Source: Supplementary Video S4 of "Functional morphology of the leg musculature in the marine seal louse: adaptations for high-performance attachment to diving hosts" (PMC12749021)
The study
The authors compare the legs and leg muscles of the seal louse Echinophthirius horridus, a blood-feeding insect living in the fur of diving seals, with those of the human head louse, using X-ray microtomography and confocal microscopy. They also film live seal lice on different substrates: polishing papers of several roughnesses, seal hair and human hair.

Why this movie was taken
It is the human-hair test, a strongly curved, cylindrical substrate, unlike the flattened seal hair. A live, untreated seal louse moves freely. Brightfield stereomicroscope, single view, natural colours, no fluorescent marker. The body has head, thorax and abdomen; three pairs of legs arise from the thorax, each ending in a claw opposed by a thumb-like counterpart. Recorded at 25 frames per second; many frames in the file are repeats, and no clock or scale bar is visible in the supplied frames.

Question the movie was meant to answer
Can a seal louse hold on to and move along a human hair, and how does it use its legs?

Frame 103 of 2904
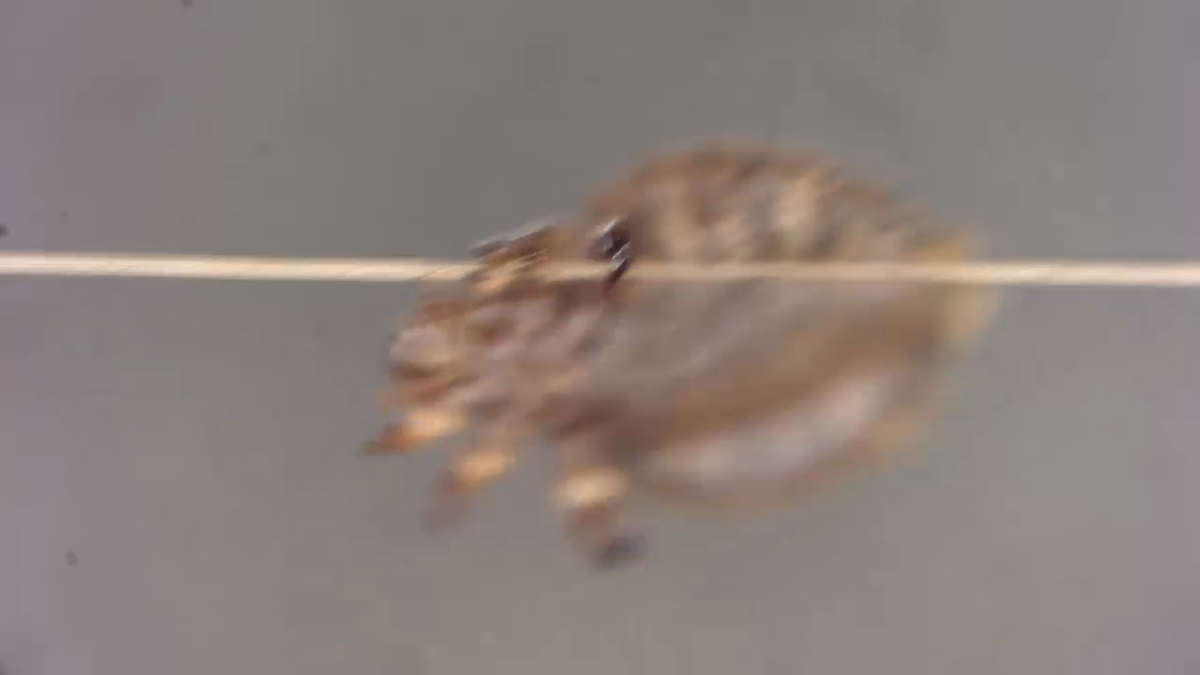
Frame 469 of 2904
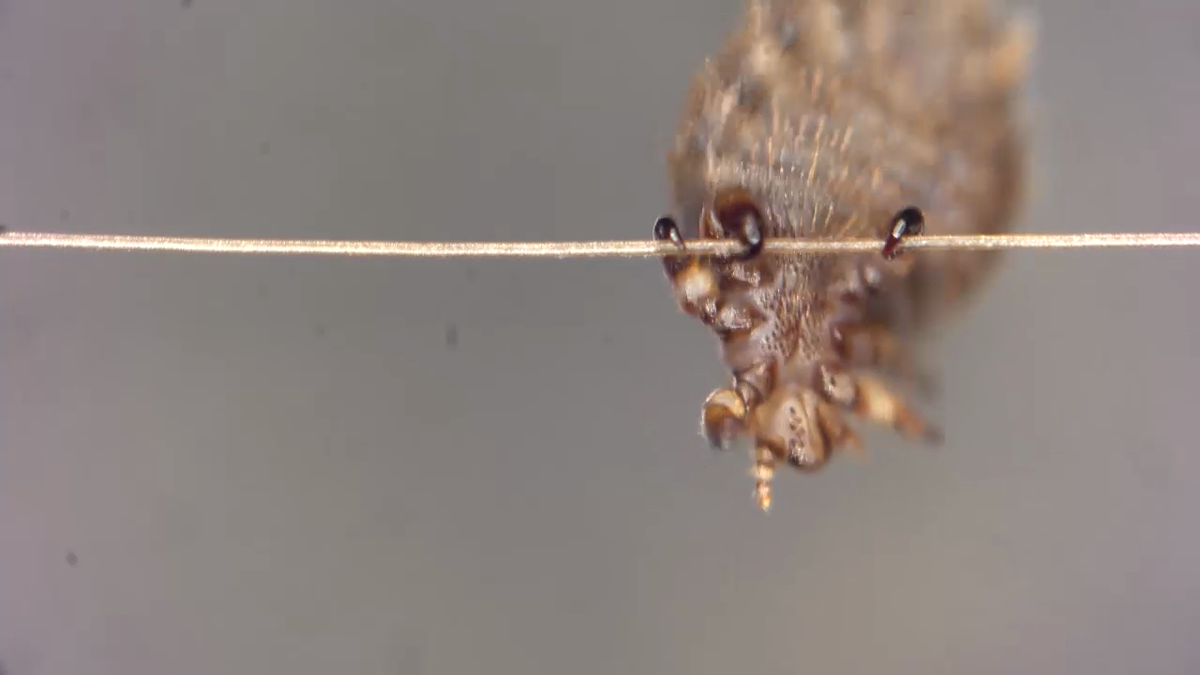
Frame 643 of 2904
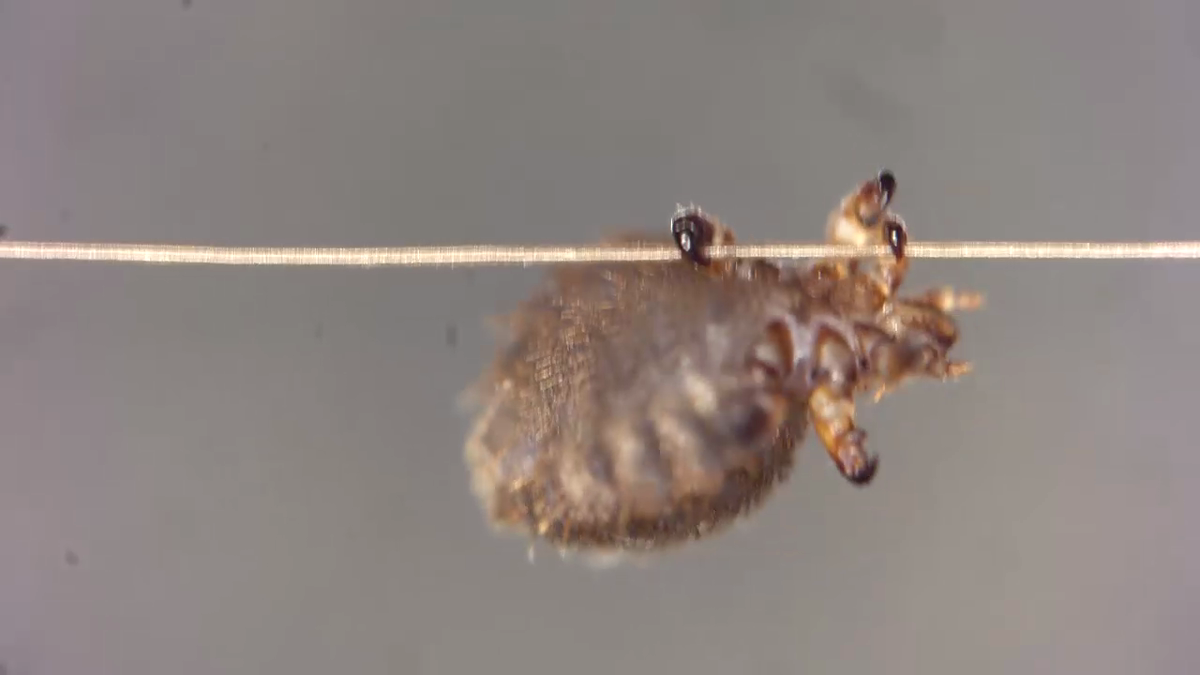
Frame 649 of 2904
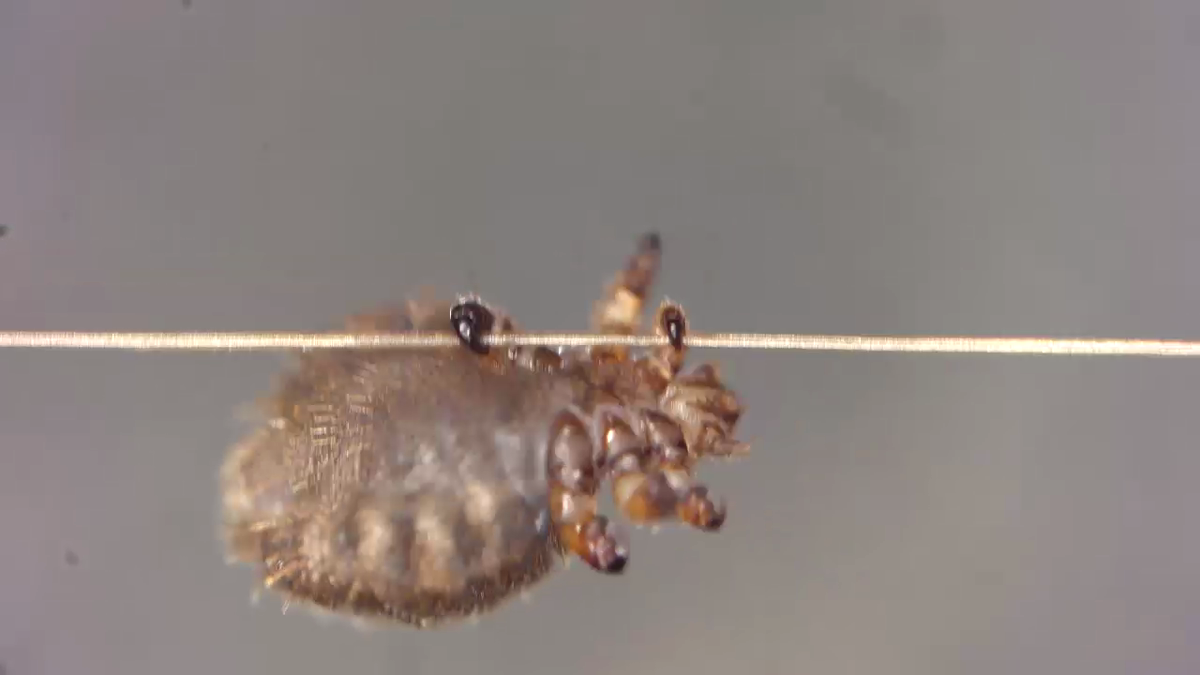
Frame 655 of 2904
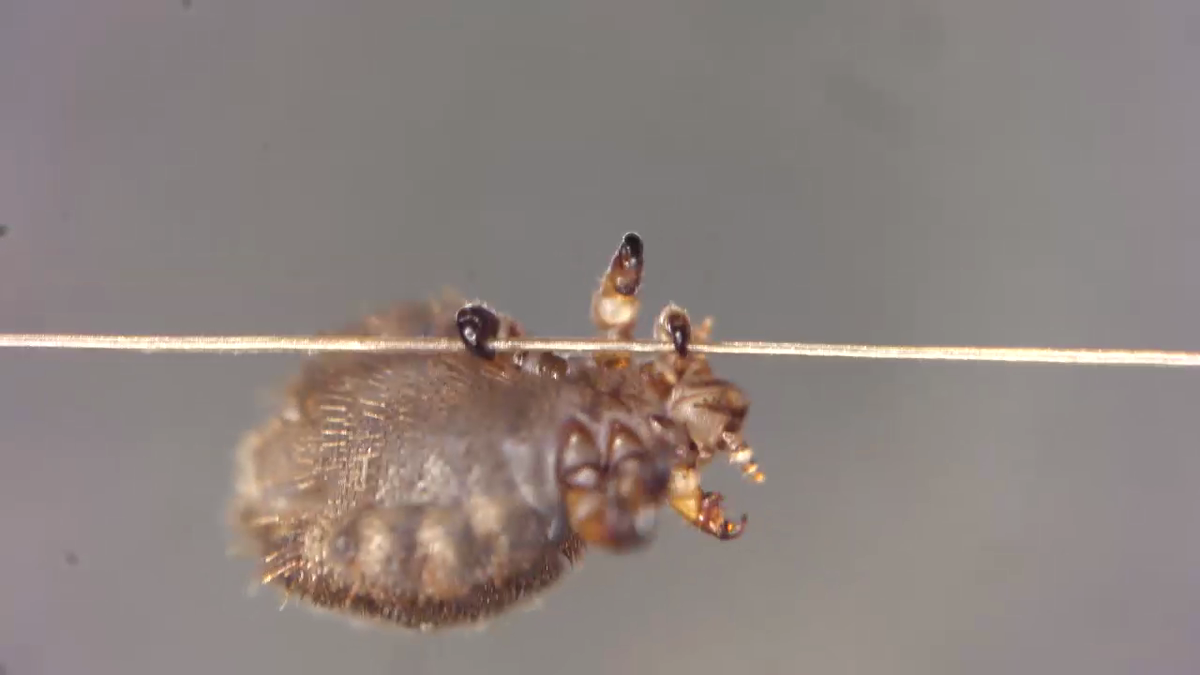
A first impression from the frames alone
Follow-the-leader footholds: each claw is set almost against the claw in front. Seen: the hind claw ends beside the middle claw (166, 829, 919), and the middle claw ends beside the foreclaw (1077, and as noted at 79 to 103). The gaps are about a claw width, much shorter than the open spread at 746 or 911. It occurs with the legs of either side. Inference: a rear leg may use the position of the leg ahead as a target, so only the foreclaw must find new hair. Established: stick insects place a rear foot close to the foot in front using position sense. A lone fibre is a case where this would save searching, and a failed foreleg grip would then stall the whole chain, as happens later. The alternative is that body geometry alone limits how far each leg can reach.

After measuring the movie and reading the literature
Louse sets hind claw just behind middle claw
On a single hair, one seal louse put its hind claw down right behind the middle claw in all six steps that could be followed, but its middle claw often stopped short of the front claw, and the film cannot tell aiming from limited reach or bumping.

What the claim of foothold targeting needs first: a leading claw must be displaced, and the follower's landing must shift with it. That test cannot be run on this film. The weaker substitute, natural covariation measured from the leg base, did not hold up. A first run looked significant but mixed landing frames with later ones. On true first-seen frames the hind leg gives p 0.15-0.17 (4-5 landings), reaching 0.025 only with a blurred sixth, and the middle leg gives p 0.25.

What is seen: one seal louse walks on a hair with the three legs of one side, then, after turning, with those of the other. The foreclaw reaches out, the hind claw comes up to the middle claw, then the middle claw moves up behind the foreclaw. In 6 of 6 hind landings the hind claw settles 23-27 px behind the middle claw, about one claw thickness; their shadows merge in 5 of 6. The middle claw is less regular: 6 of 9 landings settle within 29 px of the foreclaw and 3 of 9 leave clear bare hair. Its landings scatter less relative to the body than relative to the foreclaw, which favours reach over following.

Why the hind spacing is so constant is untested. The hind claw may run into the middle claw, but the gap closed after first contact in only 3 of 6 landings, and sampling of about 0.2 s resolves no collision. Stereotyped reach could give much of the pattern: airborne claws of the free side bunch in 2 of 5 simultaneous comparisons without any foothold, though they are 86-113 px apart in the other 3.

The proposed benefit, less searching for the rear legs, is not supported. With the foreclaw planted, the middle claw hovered and briefly touched for about 65 frames before gripping (one case), and similar close landings appear in dense seal hair, in about three hind steps judged by eye. The flat-surface movie cannot test it.

The source paper says forelegs find a foothold first and that three legs suffice on human hair; none of the supplied figures or supplements shows claw spacing. Placing a rear foot near the one in front is known in stick insects (reviewed in PMC6305554) and mice (PMC8641919). What remains is a modest measured case in one louse, most simply explained by stepping order and reach, possibly with a stop at the middle claw. High-speed film with the middle claw removed would decide.

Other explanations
1. Targeting by position sense, as in stick insects (about 20%). For: 6 of 6 close hind landings; airborne spacing looser in 3 of 5 simultaneous comparisons. Against: the needed covariation of landing with the leading claw does not hold up on true first-seen frames (hind p 0.15-0.17 without blurred 111; middle p 0.25); error in the shared coxa landmark inflates slopes; the decisive test, displacing a leading claw, cannot be run here.
2. Fixed body geometry/stereotyped gait alone, without any stop (about 20%). For: the hind first-seen gap SD (about 5-6 px) is hardly below its body-frame SD (about 7 px without frame 111); middle landings fit it; airborne claws also bunch at 21 and 76 (2 of 5). Against: very narrow settled hind gap (SD 1.5 px).
3. Following saves the rear legs from searching: not supported. With the foreclaw gripping at 656-731, the middle claw hovered and touched at 666-671 before gripping at about 731 (1 case); close landings also occur in dense seal hair.
4. Optical artefact: rejected. Pans and refocusing move all claws together.

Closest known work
Nearest opened: PMC6305554 (Durr & Schilling 2018), stick insects: contact position passed between legs of one side, citing Cruse 1979, Dean & Wendler 1983, Theunissen 2014 (originals not opened). Same: rear leg placed near the leg in front. Differs: motion capture of a long-legged climber. Left as new: only the measured claw spacing of one seal louse on one hair, 6 hind and 9 middle landings.
PMC8641919 (opened): mouse hindpaw follows forepaw, dependent on muscle spindles; has the perturbation lacking here.
PMC10770372 (opened by keyword): seal-louse pull-off forces; no stepping passage found.
PMC6082075 (abstract only): head-louse orientation.

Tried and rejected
Covariation as evidence for targeting: significant in a check, withdrawn after a check (see details). Automatic claw separation from hair shadows merges neighbouring claws, so it was used for widths only. Foreclaw-absent test: after fore loss at 136-465 the middle and hind claws mostly stay planted; after fore loss at about 1111-1131 the middle claw let go and had not regripped by 1206; body roll changes too, so neither is clean. Late part (1691-2176): one hind claw holds, no walking steps.

